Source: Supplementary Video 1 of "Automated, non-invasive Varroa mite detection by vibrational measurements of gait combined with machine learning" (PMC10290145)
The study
The authors record vibrations with an accelerometer from pieces of honeybee (Apis mellifera) brood-comb, about 3 × 3 × 2.5 cm, while filming them, and test whether Varroa destructor mite, bee and background vibrations can be told apart by software.

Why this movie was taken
It pairs filmed behaviour with the vibrations recorded at the same time. Two clips are joined: a honeybee at her cell, then a Varroa mite on brood-comb. Panel a, camera view. Panel b, two-dimensional Fourier transform (2DFT) of the vibration, updating in real time: vertical axis, vibration frequency; horizontal axis, spectral repetition (how often pulses recur); colour, acceleration magnitude on a log scale, red high, blue low; filtered and cropped. Panel c, position of the signal in discriminant function (DF) space; large circles probably mark training-group centres (by the paper's data colours, blue bee, black mite, cyan background), and the small red marker with a trail probably the current signal. Scale bar and clock: none seen.

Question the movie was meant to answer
How do the 2DFT and the position in DF space relate to what each animal is doing?

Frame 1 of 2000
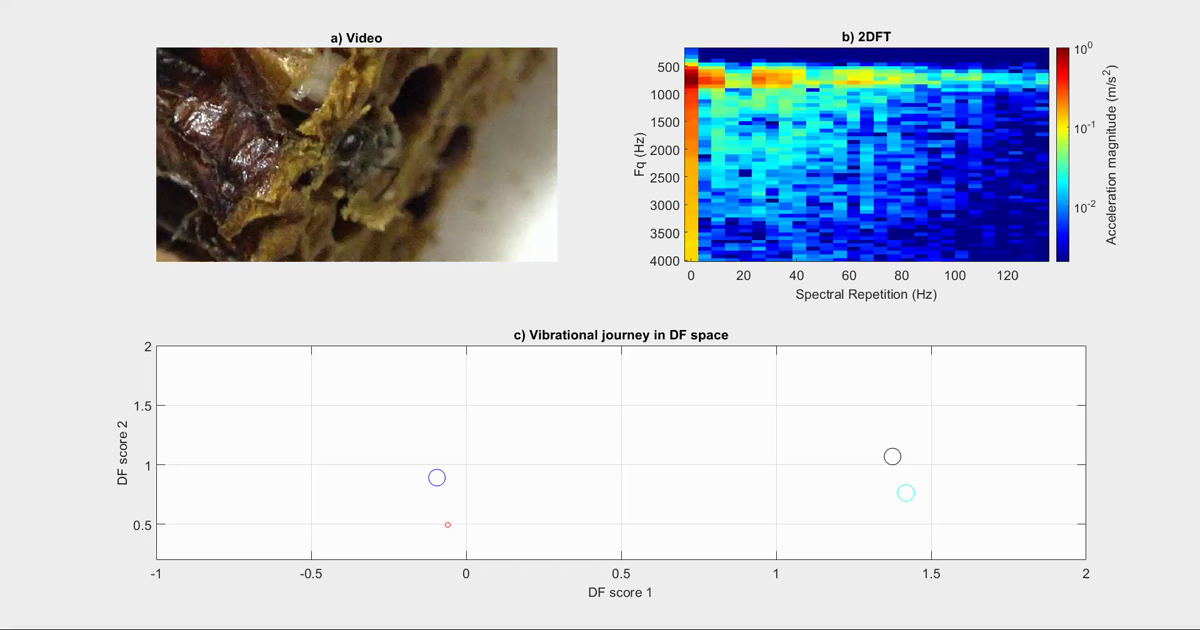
A honeybee sits in the mouth of her brood-comb cell, with her head, compound eye and one elbowed antenna visible among torn, crumbly wax; she leans over a loose flap, probably part of the capping. Brood cells are wax cups lined with old cocoon silk, where larvae pupate under a capping that the new adult chews away. The authors describe her as emerging and the ragged rim fits, though one frame cannot show chewing.

Comb carries vibration, so legs, mandibles or body pushing on the wax send pulses to the accelerometer. Varroa, which reproduces in capped cells and feeds on the brood, walks on the same material but weighs less than a hundredth of a bee, so its footfalls should be far weaker. The experiment asks whether force, frequency and rhythm separate the two animals from background.

The comb is already vibrating: energy concentrates at about 500–900 Hz, extends more weakly to 4000 Hz, and is modulated mostly below about 40 Hz. This fits irregular contacts, with the strong band perhaps shaped by comb resonance. Thoracic muscle pulses are another possibility: in hives, bees' pulses lie mostly at 300–450 Hz with strong harmonics (PMC5298260), and a filter here leaves almost nothing below about 450 Hz, so only the harmonics would show. The signal lies near the presumed bee centre and far from mite and background along DF score 1, but below the bee centre on DF score 2, so the match is not exact.

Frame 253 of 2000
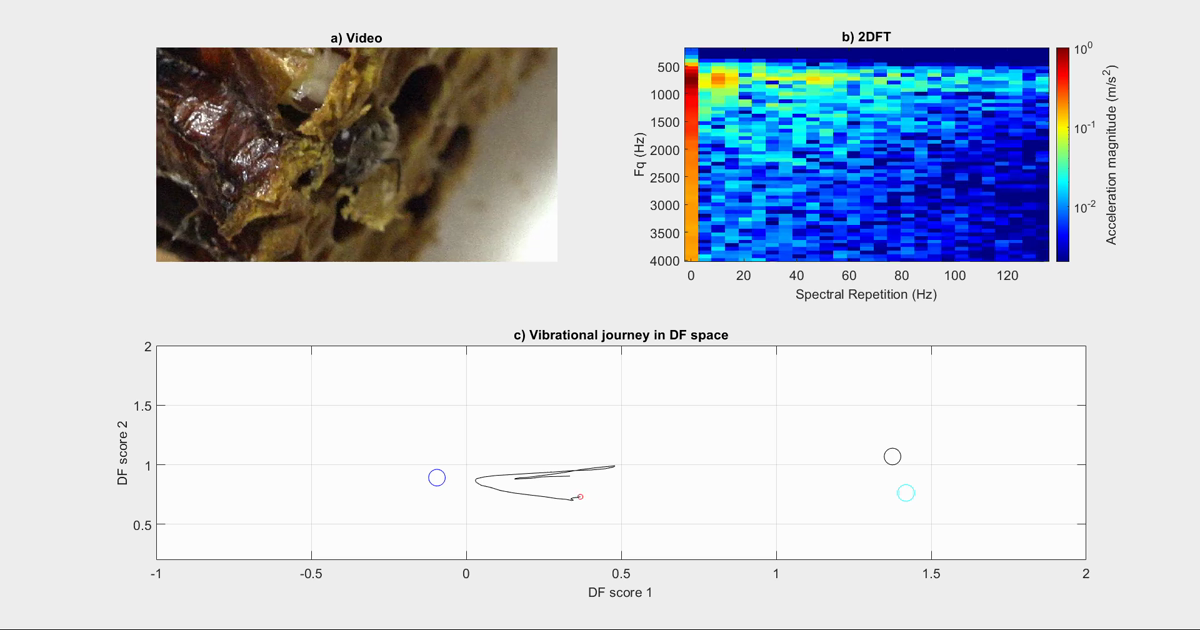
The bee nods and probes in her cell mouth without leaving it: her head first leans over the wax flap, then draws back so that more of the flap shows, then returns partway, while her elbowed antenna swings across the wax. Her thorax never comes into view. The vibration does not rise and fall with this visible movement, so hidden actions, such as legs bracing inside or mandibles on the rim, probably drive much of it.

Energy spreads to about 2000 Hz early on, surges again late in the interval, mainly at 500–1000 Hz, then weakens. Short, hard contacts would excite a broad range, while softer rubbing would give less. The steady part of the vibration peaks at about 710–775 Hz in lulls and bouts alike, which favours a comb resonance struck in different ways; the uneven strength argues against steady thoracic buzzing. The display appears rescaled to that peak each time, so it shows proportions rather than absolute force.

In DF space, the signal first swings to about 0.87 on score 1, beyond halfway toward mite and background, then returns and wanders mostly between 0 and 0.5, on the bee side. A single moment of bee activity can therefore be ambiguous, probably when her low-frequency band is weak.

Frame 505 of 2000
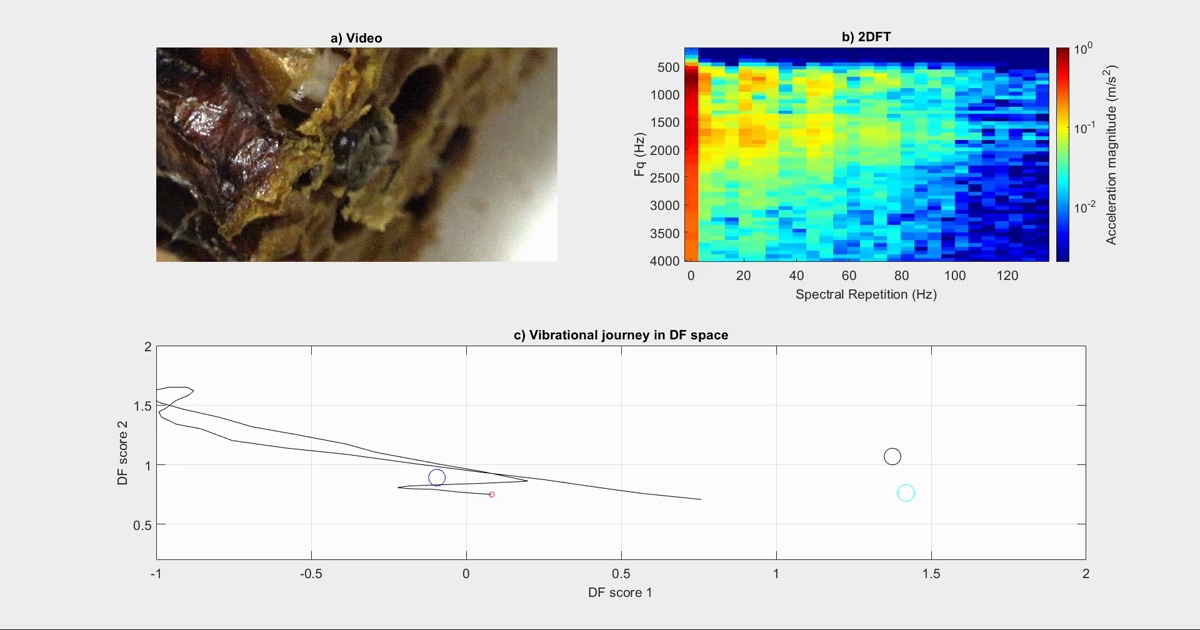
The bee is still in her cell mouth, and her activity alternates between lulls and much harder contacts with the comb. She nods forward over the flap, then lifts her head back as a bout at 500–1000 Hz peaks, so shifting her weight or bracing her legs could have produced it. That bout fades, then a second band at about 1200–1900 Hz grows into the broadest vibration so far. It spreads smoothly across repetition rates to about 100 Hz, as expected if one brief pulse, perhaps 10 ms long, dominates. A mandible snap, slipping foot or cracking wax could cause it; none is visible, and a short thoracic pulse remains possible. The interval ends with energy reaching 4000 Hz in stripes roughly 20–25 Hz apart, suggesting sharp contacts about 40–50 ms apart.

The second band means one comb resonance cannot explain everything; contact site or type probably matters too.

The lull carries the signal to about 0.75 on score 1, past halfway toward mite and background. The strong pulse then drives it beyond the bee centre, to about −1, before it returns near that centre. Her weak movements are therefore the ambiguous ones.

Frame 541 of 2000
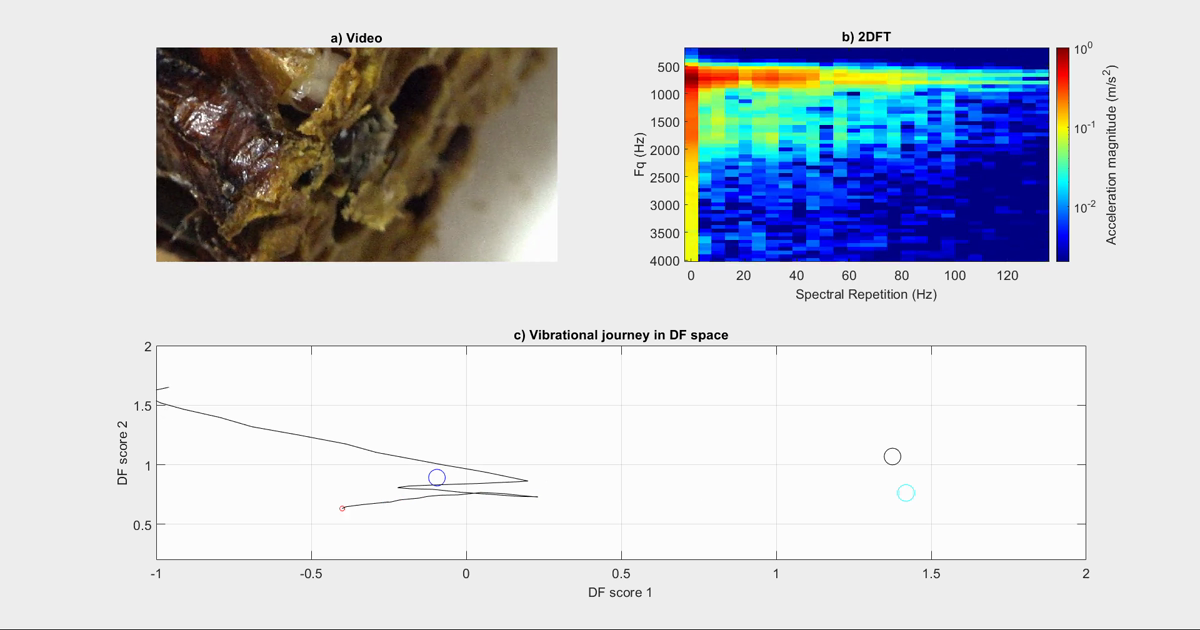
The bee makes a new contact that shakes the comb in a narrower range than the previous one. Her head rolls slightly and draws back in the cell mouth, so the eye narrows against the rim and more of the hairy face shows, while her antenna swings over the flap; no mandible or leg stroke is visible.

The 1200–1900 Hz band fades first, while stripes about 10–12 Hz apart suggest contacts roughly 80–100 ms apart. Energy then gathers at about 600–850 Hz and spreads almost evenly to 130 Hz repetition, as expected when one pulse of only a few milliseconds outweighs the rest. A foot or body pushing on a different part of the comb could probably excite the lower band alone; a brief thoracic pulse remains possible.

In DF space the signal drifts to about 0.23 on score 1, then reverses past the bee centre to −0.4. Strong pulses again push it away from mite and background, but this one lowers score 2, whereas the broader pulse raised it. Score 2 may therefore reflect how much energy lies above the low band.

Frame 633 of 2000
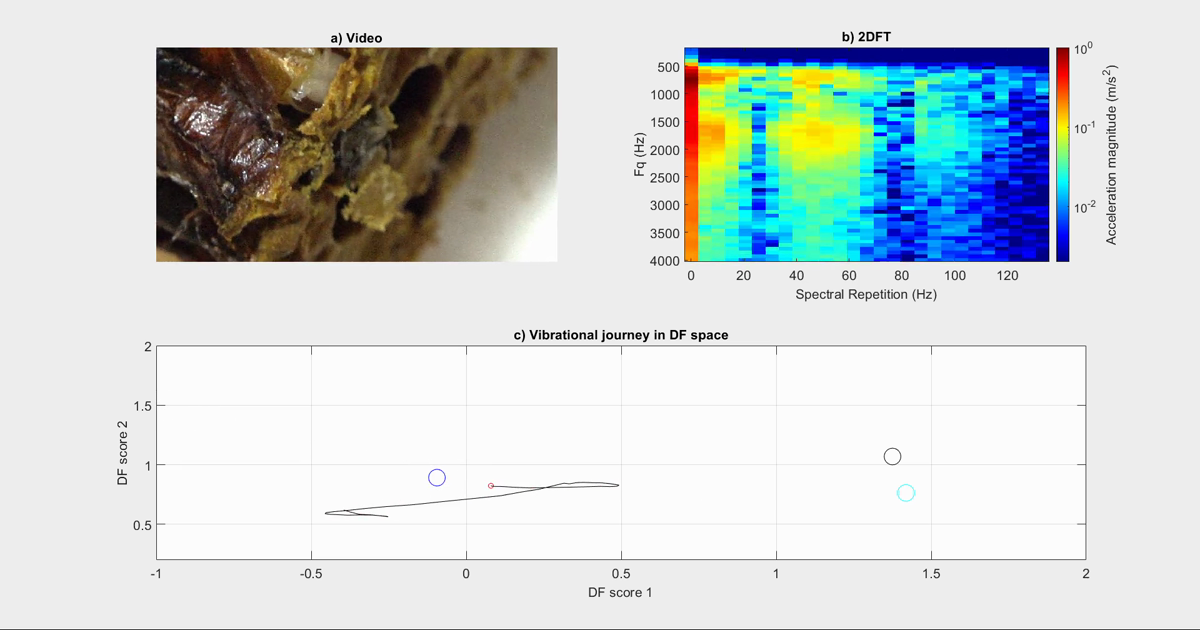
The bee turns and draws back into her cell: her eye disappears behind the rim, the face shows more frontally, and the wax flap rises toward the opening as her head leaves it. She had probably been holding the flap down and it springs back, rather than being pushed aside. Her antenna flicks out beyond the flap and then bends back; a second dark process near the flap's base could be the other antenna or a foreleg. No mandible or leg stroke is visible.

The 600–850 Hz band first returns in stripes roughly 10 Hz apart, suggesting contacts about 100 ms apart, then fades. The new vibration reaches 4000 Hz, strongest near 1500–2000 Hz, with deep gaps near 25 and 75 Hz repetition. Two similar pulses about 20 ms apart would produce this pattern: perhaps a foot slipping and catching, two mandible contacts, or wax giving way and rebounding. That spacing is too slow for single wing-muscle cycles, known to run near 200 Hz.

The lull carries the signal to about 0.5 on score 1, and the paired pulses return it to 0.08, toward the bee centre. Score 2 rises mainly as the low band fades, before the pulses, which supports its link to the balance between bands rather than to force.

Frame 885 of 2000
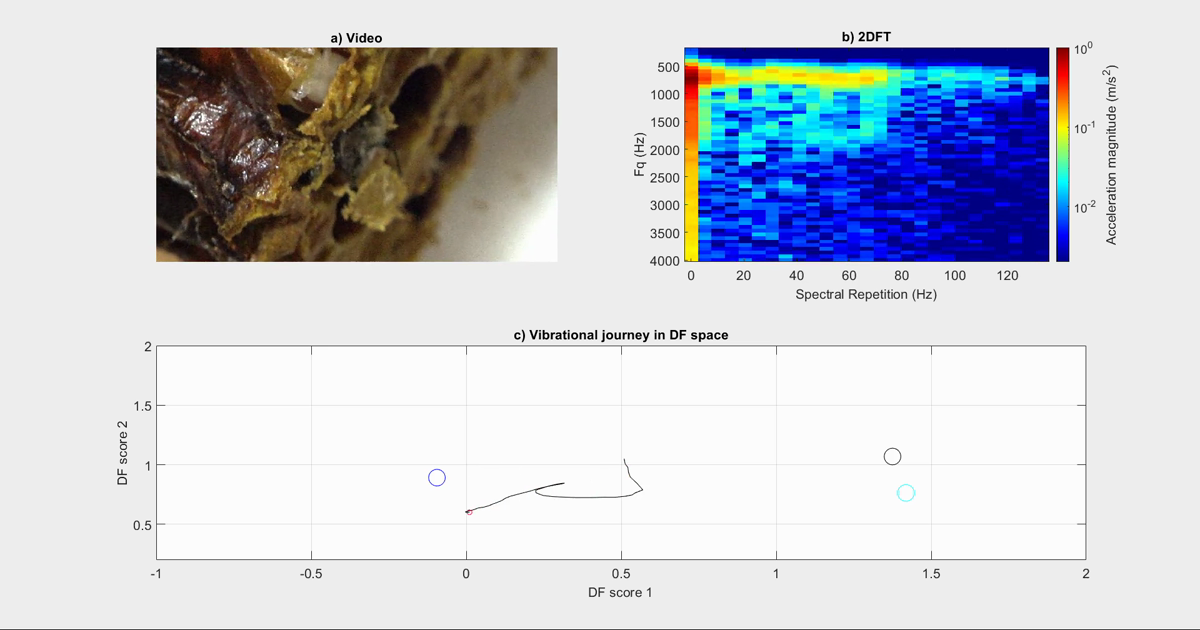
The bee draws further into her cell after the sharp paired strike, nearly pauses with an antenna folded beneath her face, then pushes forward again. In that push her head swells back into the opening, the eye briefly reappears at the rim and she covers the flap; she then draws back a little and the antenna swings out. The advance is lost almost at once, so these frames do not show emergence progressing.

The energy reaching 4000 Hz is gone, leaving mainly a 600–850 Hz band that weakens into patchy, low vibration before recovering. The renewed band builds as she pushes and is fairly even to about 75 Hz repetition, suggesting one dominant pulse roughly 13 ms long. A foot or body loading the wax is probably responsible, since a sharp impact would be expected to excite higher frequencies too.

The pause carries the signal to about 0.57 on score 1, and the new push returns it to 0.01. Score 2 peaks near 1.17 when 900–1600 Hz energy rivals the low band, and falls to about 0.6 whenever the low band dominates, so it again follows the balance between bands.

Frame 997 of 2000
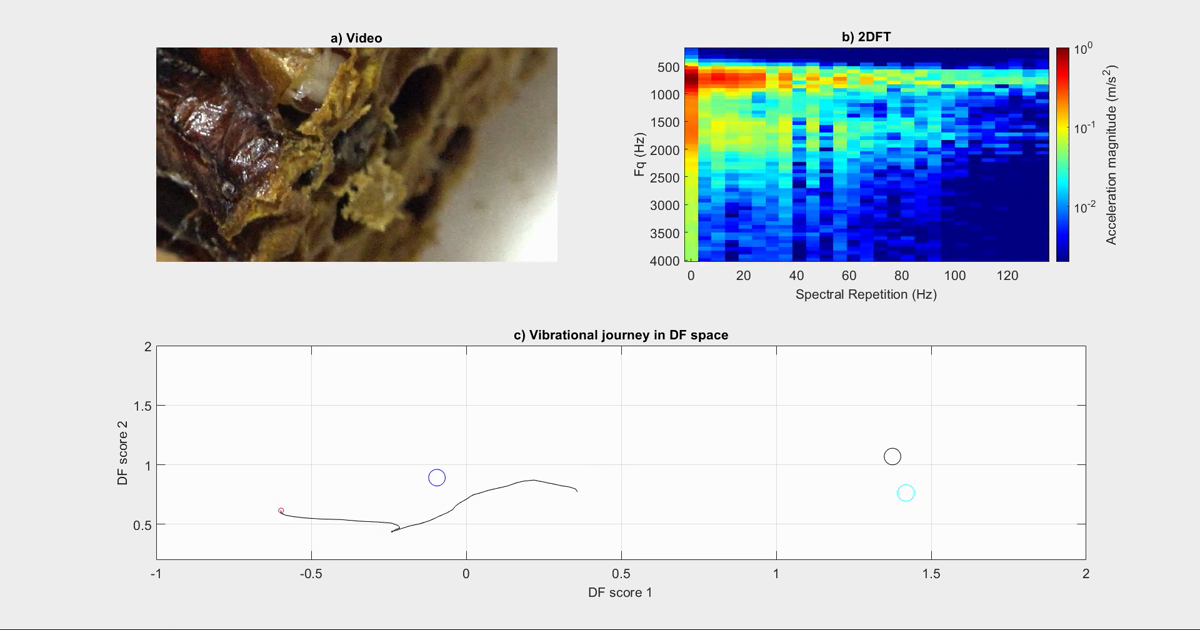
The bee eases off and withdraws to her deepest position yet, resumes with a run of light contacts, then builds to her strongest push of this interval. Her head fills less of the opening, a gap opens between face and flap, and the flap stands up in front of her. One antenna sweeps outside the rim, and near the end a second slender process, probably the other antenna, reaches down to the flap's edge, as if she is probing the wax. Because the head gains no ground while the vibration strengthens, the load probably comes from legs or body hidden inside the cell.

The 600–850 Hz band weakens, then energy spreads to about 2000 Hz in stripes roughly 15 Hz apart, suggesting contacts about 65 ms apart. The vibration next narrows to the low band and finally intensifies, with a second band at about 1300–2000 Hz returning. Most of this energy lies below 35 Hz repetition, as expected from a longer contact or cluster lasting perhaps 30 ms rather than one snap.

Score 1 retreats only to 0.36 in this lull, then passes the bee centre to −0.6. Score 2 falls to 0.45 as the low band takes over and recovers to about 0.6 as the upper band returns.

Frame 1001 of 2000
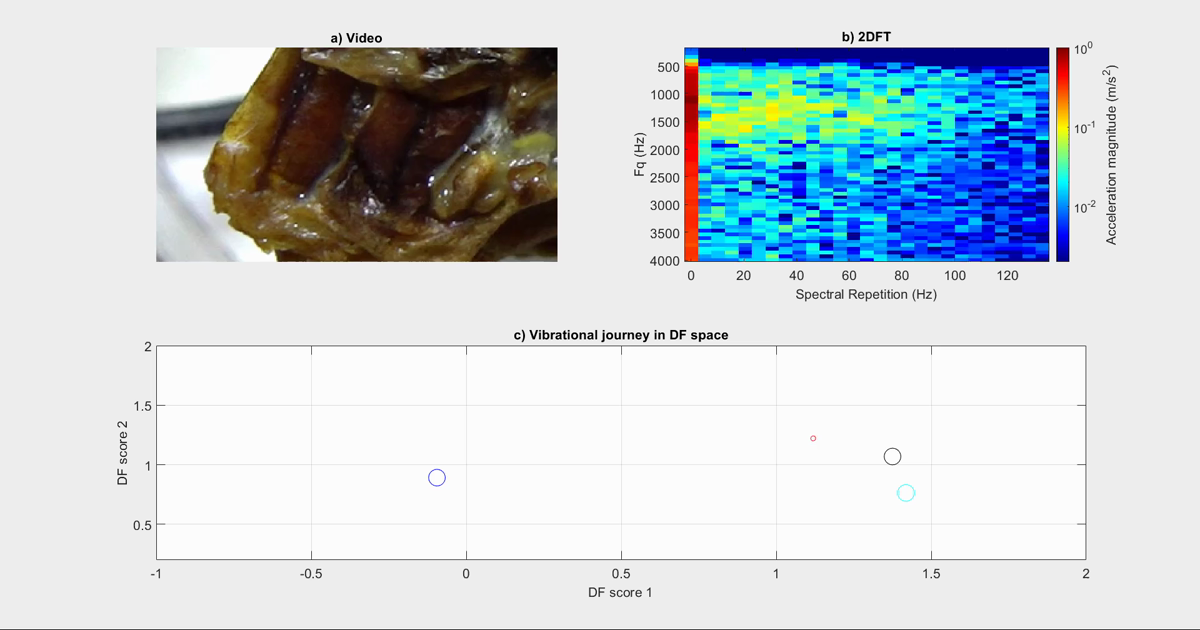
The movie has switched to the mite clip, so this is a new animal on another piece of comb, not a change in the bee. Several brood cells lie cut open, their walls dark brown as expected where cocoons and residues have built up over generations. No Varroa can be made out on the surfaces in view; it may be on a hidden face of the comb, or its flat, reddish-brown body may blend with the linings.

The comb's vibration lacks the bee's strong 600–850 Hz band. Its fluctuating part is weak and diffuse, highest at about 1000–1800 Hz and below 85 Hz repetition, as light, irregular footfalls might produce. The intense column at zero repetition reaches 4000 Hz and represents steady vibration, probably mostly background or sensor noise rather than mite force. Its peak sits near 1100 Hz rather than the bee clip's 700–800 Hz, so this piece of comb may resonate differently.

The signal starts at about 1.12 on score 1 and 1.22 on score 2, nearer the presumed mite centre than background. Those centres differ mainly in score 2, so distinguishing a mite from an empty comb may depend on subtle spectral patterning.

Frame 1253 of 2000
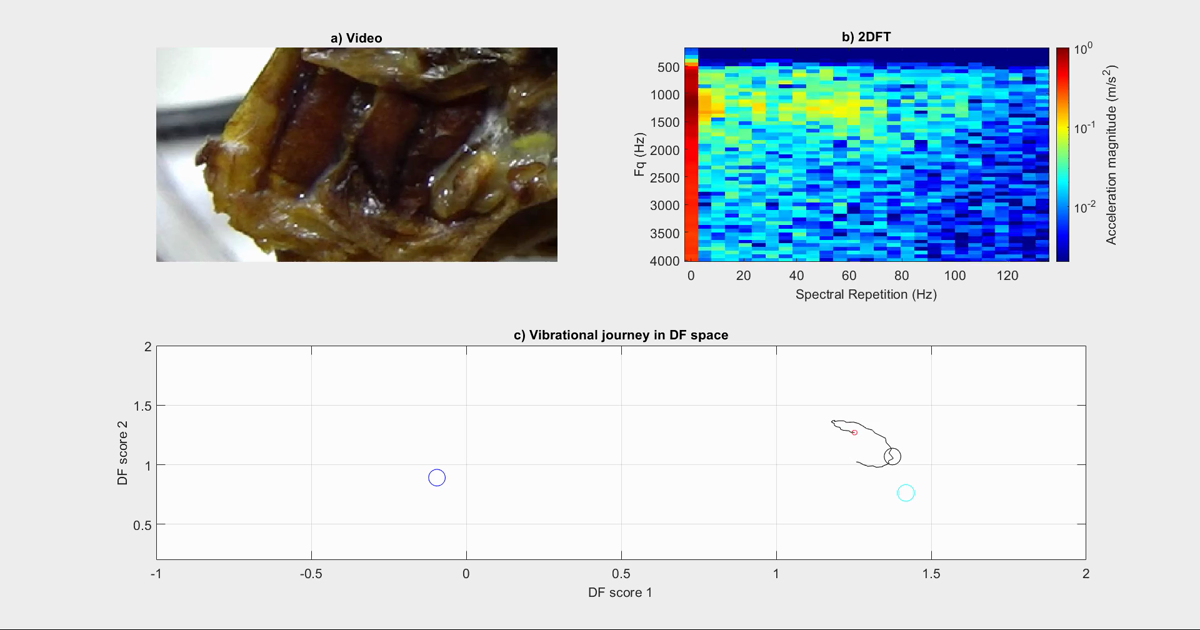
The mite climbs into view: a small reddish-brown Varroa comes round the lower outer edge of the comb and walks up the outside of the cell wall, covering about one and a half body lengths. Its legs show as thin dark processes, some gripping the wax while others are held up ahead of the body. Varroa are known to walk with the forelegs usually raised like antennae, and these carry its main olfactory organ (PMC7349574), so the weight falls on the other three pairs. Attaching and peeling feet could shake the comb in light, irregular pulses.

The vibration comes in weak bouts, at about 700–1600 Hz. Judged against each clip's steady high-frequency noise, and if that noise is the same in both, they reach roughly a tenth or less of the bee's strongest. They rise twice, quieten, then return at 1000–1500 Hz, with patches near 5, 25 and 45–65 Hz repetition rather than one clear step rhythm.

The signal circles the presumed mite centre and never nears the bee. It sits near 1.0 on score 2 in the quiet spells and climbs to about 1.37 before the last bout's reading of 1.27, away from background. That supports score 2 separating faint mite activity from empty comb, although even the lulls stay above the background centre.

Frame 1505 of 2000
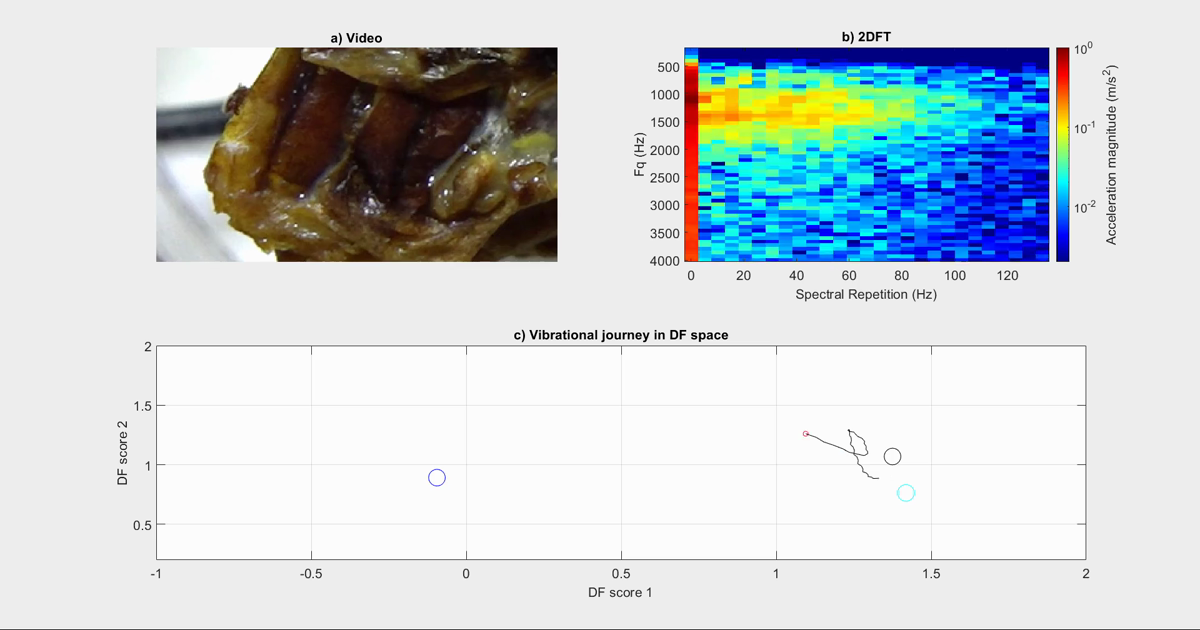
The mite climbs on up the outer cell wall, covering about two body lengths and staying visible throughout, with its legs gripping the wax and its front pair repeatedly raised. The walk looks nearly continuous, whereas the vibration comes in separate bouts, so only some of its contacts shake the comb strongly.

Light pulses at 1000–1500 Hz first continue, then a much stronger bout fills about 600–1800 Hz, fairly evenly to 80 Hz repetition, suggesting one dominant pulse roughly 12 ms long. A foot pad peeling free or a slip could cause it. Judged against the steady noise, it still reaches only about a tenth of the bee's strongest vibration. After near-quiet, a similar bout at 900–1700 Hz returns.

The early light pulses lift score 2 to 1.6, the furthest yet from background, and the strong bout pulls score 1 down to 0.97, still on the mite side of halfway. In the lull, score 2 falls to about 0.9, slightly nearer background than mite, although the mite is still on its feet and climbing, so even a walking mite can briefly look like empty comb.

